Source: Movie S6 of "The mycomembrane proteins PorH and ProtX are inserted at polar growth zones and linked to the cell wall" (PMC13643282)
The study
This bacterium has a cell wall of peptidoglycan and arabinogalactan, surrounded by an outer membrane called the mycomembrane. The authors use tagged proteins and live imaging to study how proteins are assembled into the mycomembrane and how they behave there.

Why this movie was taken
It is a fluorescence dilution assay for ProtX, a mycomembrane protein. Cells express ALFA-tagged ProtX from an IPTG-inducible promoter (the caption gives a ΔporH background, the main text a wild-type one). They were labelled beforehand, then grown on an agarose pad; the paper describes this assay as done without further label. Three panels show the same field, each overlaid on phase contrast: left, MM (mycomembrane lipids, 6-TMR-Tre, red); middle, PG (peptidoglycan, HADA, cyan); right, ProtX (surface-exposed tag bound by Atto488 anti-ALFA nanobody, green). One frame every 20 min; the printed clock runs from 0 to 340 min, although the caption says 4 h. Scale bar 3 µm.

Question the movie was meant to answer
What happens to the position and brightness of each of the three labels over time as the cells grow?

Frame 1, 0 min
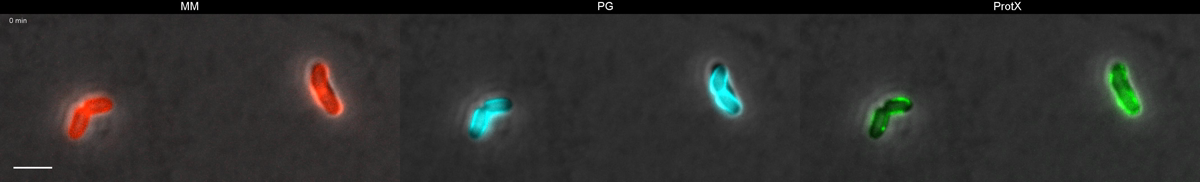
Corynebacterium glutamicum is a rod that elongates at its poles, where new peptidoglycan and arabinogalactan are inserted and the overlying mycomembrane must expand to match. Wall along the sides is largely inert, so a covalently incorporated label such as HADA should stay in old wall while new poles emerge unlabelled. Trehalose lipids marked by 6-TMR-Tre sit in a membrane and may instead spread laterally. The nanobody marks only ProtX already exposed at the surface, so later, unlabelled ProtX will be invisible. The test is whether labelled ProtX follows the immobile wall or the lipids, and whether each signal thins out through growth.

At the start, one cell is a bent rod and the other is a V-shaped pair, probably daughters still joined after the snapping division typical of this genus. All three labels are present, but their patterns already differ. Lipid label surrounds the cells, poles included. Peptidoglycan label is strong along the sidewalls and weak at the pair's outer poles and one pole of the single rod, suggesting that some polar growth followed HADA labelling. ProtX is patchy, with bright foci on the pair and weak signal at its lower pole. A single frame cannot show whether these patches are mobile.

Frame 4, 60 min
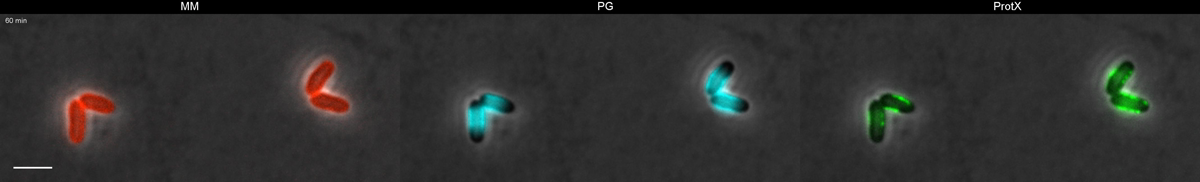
The bent rod turns out to have been close to division: by 20 min it has snapped into a V-shaped pair. In this genus, V-snapping is a mechanical rupture of the outer envelope around a completed septum that takes about 10 ms and leaves a hinge (PMC4999543).

All four cells then grow from their poles. Peptidoglycan label stays on the sidewalls while unlabelled caps enlarge at the outer poles. In the older pair, the division-derived poles also become unlabelled by 40 to 60 min; the newly divided pair shows little of this at its junction, consistent with new poles needing time to start elongating. Lipid label still surrounds the cells, including these caps, so pre-labelled lipids have probably spread over new wall. It dims per area, yet its sum over each cluster has not fallen, as expected if a fixed pool is being spread thinner; the brightest lipid areas start near the display limit, which could hide some bleaching.

ProtX remains patchy and unequal between daughters, with bright sidewall foci and a weak outer pole on the dimmer older daughter. It has not evened out like the lipids, suggesting restricted mobility, but foci near some poles mean it does not simply copy the peptidoglycan pattern.

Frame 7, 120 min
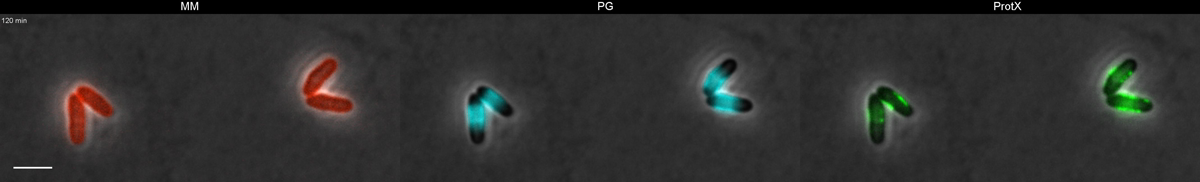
The four cells keep elongating from their poles without dividing, so any fading of label now reflects envelope expansion or loss of signal rather than sharing between daughters. The peptidoglycan bands keep their length, near 1.9 µm in most cells, while the unlabelled caps beside them lengthen. They also fade: their summed signal drops about 15% in this hour. Growth at the poles cannot thin an inert band, so bleaching or wall turnover is the likelier cause. In the older pair both ends are clearly growing, the outer caps more than the division poles. The younger pair has now started at its junction too, with a division-side cap of about 0.5 µm in one daughter and 0.3 µm in the other. The older daughters also swing closer together, probably pushed by growth near their contact.

Lipid label dims per area but covers the new caps, and its sum falls only a few per cent, so spreading of a fixed pool explains most of the dimming.

ProtX sidewall foci hold their places relative to the peptidoglycan bands, and the dimmer older daughter's outer cap gains little signal. That supports slow lateral movement. A focus over unlabelled wall near one younger daughter's outer tip behaves differently: it moves from about 0.4 to 0.65 µm beyond the band while also falling slightly further behind the tip. It was probably carried outward with polar surface as new envelope was added around it.

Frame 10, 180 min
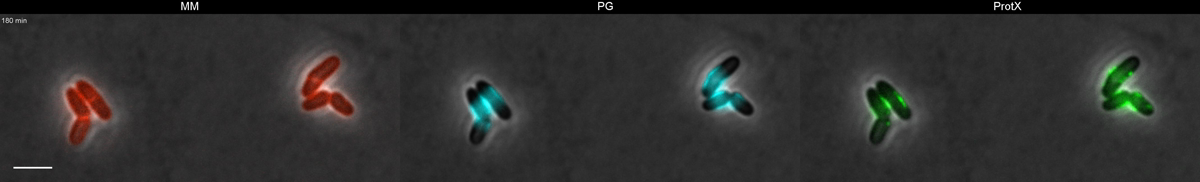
The cells now turn from elongation to division, and each septum fills with lipid label before the cell splits. A transverse lipid band appears first in one younger daughter at 140 min, then clearly in its sister and the dimmer older daughter by 160 min. The first younger daughter and the dimmer older daughter snap into V shapes by 180 min, making six cells; the younger sister keeps its band undivided, and the remaining older daughter has just gained one. If no probe was left over, pre-labelled trehalose lipids have probably moved into the septum before separation. Two membranes seen edge-on would brighten the band.

The septa cut through or near HADA-labelled sidewall, so division shares out old wall: the dimmer older daughter's outer product receives mostly unlabelled cap. No matching peptidoglycan band forms, as expected if septal wall is made after labelling.

ProtX forms no clear septal band either. The dimmer older daughter's focus happens to lie on the sidewall at its septum and goes whole to the outer product. The brighter older daughter's patch covers the outer part of its peptidoglycan band and runs about 0.3 µm past the edge, as it did earlier, although the cap beyond has lengthened. ProtX is thus split by position and moves little against the wall, even where it overlies wall without HADA.

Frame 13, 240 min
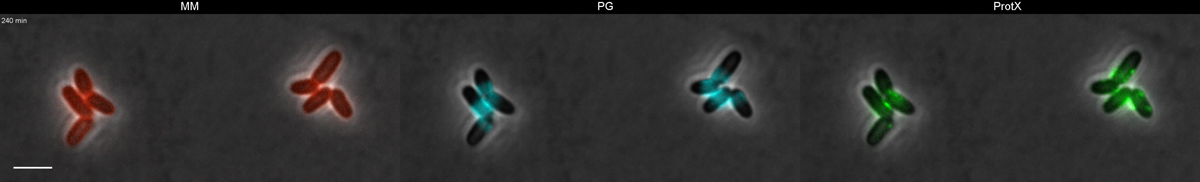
The two cells still undivided at 180 min, one younger and one older daughter, keep their septal lipid bands through 220 min and snap open by 240 min, making eight cells. The band stands for at least 60 min in the younger cell and 40 min in the older, whereas separation fits within one 20 min interval, as expected if slow septal building ends in sudden tearing of the outer envelope.

Both septa cut through old HADA-labelled wall, so each product carries label on its division-side half and an unlabelled cap at its outer pole. In the younger pair split earlier, the division poles now look darker at their tips, probably unlabelled septal wall beginning to extend. The bands dim further, and their summed signal falls by about a fifth, more than any other label.

Lipid label still outlines every cell, caps included, and its sum is almost unchanged as the cells add surface, so its dimming per area is mainly dilution. ProtX foci stay in place, and the older daughter's bright patch passes mainly to one product, leaving most of its sister dim. The patch lay off-centre, toward the outer pole, so a septum near the middle shares it unequally unless it spreads first. Summed ProtX signal is steady through this hour, so the inequality comes from how old protein was shared, with little sign of bleaching or nanobody loss.

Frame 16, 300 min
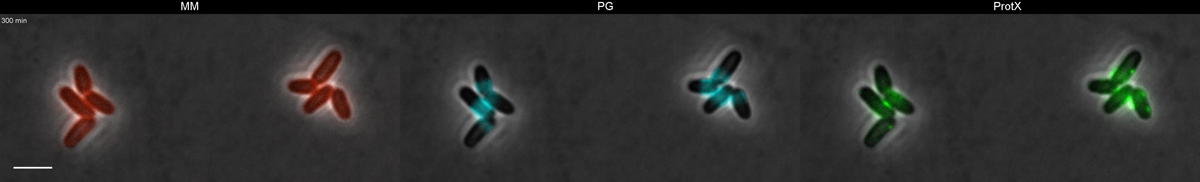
The eight cells are in a quiet phase after division. None splits, no clear new septal lipid band forms, and elongation is slow and uneven: total cell area rises by about 8% in the older cluster and 4% in the younger. Newborn cells must lengthen before dividing again, but growth may also be slowing through light exposure or local conditions; this interval cannot separate these.

What growth there is remains polar: some outer unlabelled caps extend a little while HADA bands keep their edges. In the dimmer older daughter's products, the dark zone between band and hinge widens slightly in one cell, consistent with a division pole starting to extend. The bands lose another tenth or so of their signal although little wall is added, which points to bleaching or loss of the label.

Lipid label stays spread over whole cells. Its slight dimming matches the small gain in area and its sum does not fall, so dilution is enough to explain it.

ProtX remains patchy. The brightest spot in the older cluster lies where several cells touch at a V junction and is also a peptidoglycan maximum, so overlapping signal from neighbouring sidewalls probably adds to it. Better evidence comes from isolated foci: one on a dim cell stays at its HADA band for the hour, and another persists near an outer tip over unlabelled wall. ProtX is slow-moving but not confined to labelled peptidoglycan.

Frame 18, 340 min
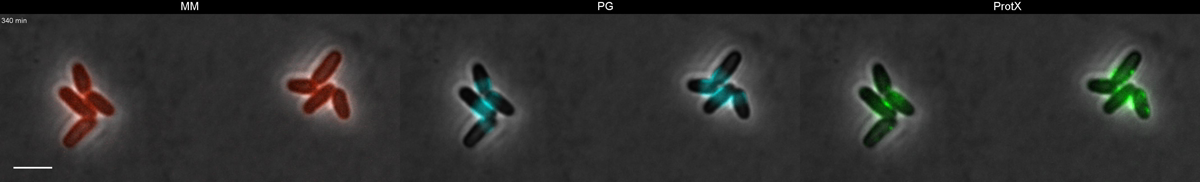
The eight cells grow very slowly: total area rises by about 5% in the older cluster and 1% in the younger, and none divides or forms a clear septal lipid band. The younger daughter that snapped by 20 min started about 2.2 µm long, reached 3.9 µm and divided again about 160 min later, with its septum visible 40 min before. The first products of the 180 min divisions in that lineage have now had the same time, yet have grown only from 2.2-2.3 µm to about 2.5-2.9 µm. This favours real slowing over a normal newborn delay. In the matching PorH movie, cells imaged every 20 min more than double their area within 140 min and keep multiplying to 240 min, so imaging at this interval need not stop growth; pad conditions, the strain or a different light dose could.

With little new surface being made, the labels hold their patterns. HADA bands keep their edges beside unlabelled caps, as expected for inert old wall. Lipid label still covers whole cells, only marginally dimmer. ProtX stays unequal between sisters, with the focus on the dim cell and the one near an outer tip still in place. Over the movie, labelled ProtX therefore mixes far less than the lipids and is passed on by position, without strictly following labelled peptidoglycan. What restrains it, perhaps clustering or wall attachment, cannot be told here.

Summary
*C. glutamicum* builds new wall at its poles and must extend its mycomembrane over it, so labels made beforehand report how old envelope is handed down. At 0 min there is one bent rod and one V-shaped pair; the rod snaps by 20 min. The four cells then elongate from their poles, leaving HADA-labelled peptidoglycan as sidewall bands of roughly constant length, about 1.6 to 2.1 µm, between lengthening unlabelled caps. Outer poles lead, and division poles follow later. Transverse lipid bands mark septa from 140 min. Two cells snap by 180 min and two more by 240 min, making eight cells, each with an unlabelled outer cap and old wall toward its division side. Growth then slows, adding about 13% and 5% to the area of the two clusters by 340 min. Throughout, trehalose lipids cover old and new surface alike while thinning out. ProtX stays in patches, mostly on or beside old sidewall, and passes unequally to daughters. This fits a fluid lipid layer carrying slow-moving proteins above an inert wall.

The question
The movie answers position clearly and brightness fairly well, within the limits of a display overlay whose brightest lipid and peptidoglycan areas start near its limit. Peptidoglycan label holds its place and is divided between daughters, but its summed signal falls by about half over 340 min. Growth dilution cannot do that, so bleaching, release or wall turnover must contribute. Lipid label spreads over caps and septa; its mean brightness falls by about 60% while cell area rises 2.2 to 2.3-fold, yet its sum drops only 4 to 10%, so most of its dimming is dilution. ProtX also nearly keeps its summed signal, but without evening out: sidewall foci keep their place relative to the peptidoglycan band and most caps stay dim. Its inheritance resembles peptidoglycan more than lipids. The match is incomplete. One patch overhangs its band by a constant 0.3 µm or so, and a focus near one outer tip moves outward over unlabelled wall. The paper's ProtX photobleaching movie agrees: in its first example bleached lipid regions recover to about a third of unbleached brightness within some 15 s, whereas ProtX gaps hardly refill in 30 s.

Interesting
First, ProtX is unequal between sisters. One older daughter's patch lay toward its outer pole, so division gave most of it to one product. Old surface protein may make sisters differ, or the nanobody may cluster ProtX. I am confident of the inequality, not its cause; the brightest spot at a V junction is weaker evidence, because touching sidewalls overlap there. A monovalent covalent tag and many lineages would test this.

Second, lipid bands mark septa for at least 40 to 60 min before snapping in two cells, yet labelled ProtX forms no clear band. Old, labelled S-layer protein in this species likewise does not spread to poles, and septa and newly exposed poles lack S-layer (PMC12337289). Lipids may flow into the septum while old surface protein stays put, although the nanobody cannot report new ProtX. I am fairly sure of the lipid timing. Faster imaging, septal FRAP and a second pulse of nanobody after snapping would test it.

Third, growth slows strongly after 240 min in both clusters, too much for a newborn delay alone. The PorH movie, at the same frame interval, shows faster and sustained growth, so light at this interval is not enough by itself unless doses differed. Pad conditions or the strain are alternatives. Unilluminated fields and lower light doses on the same pad would separate these.

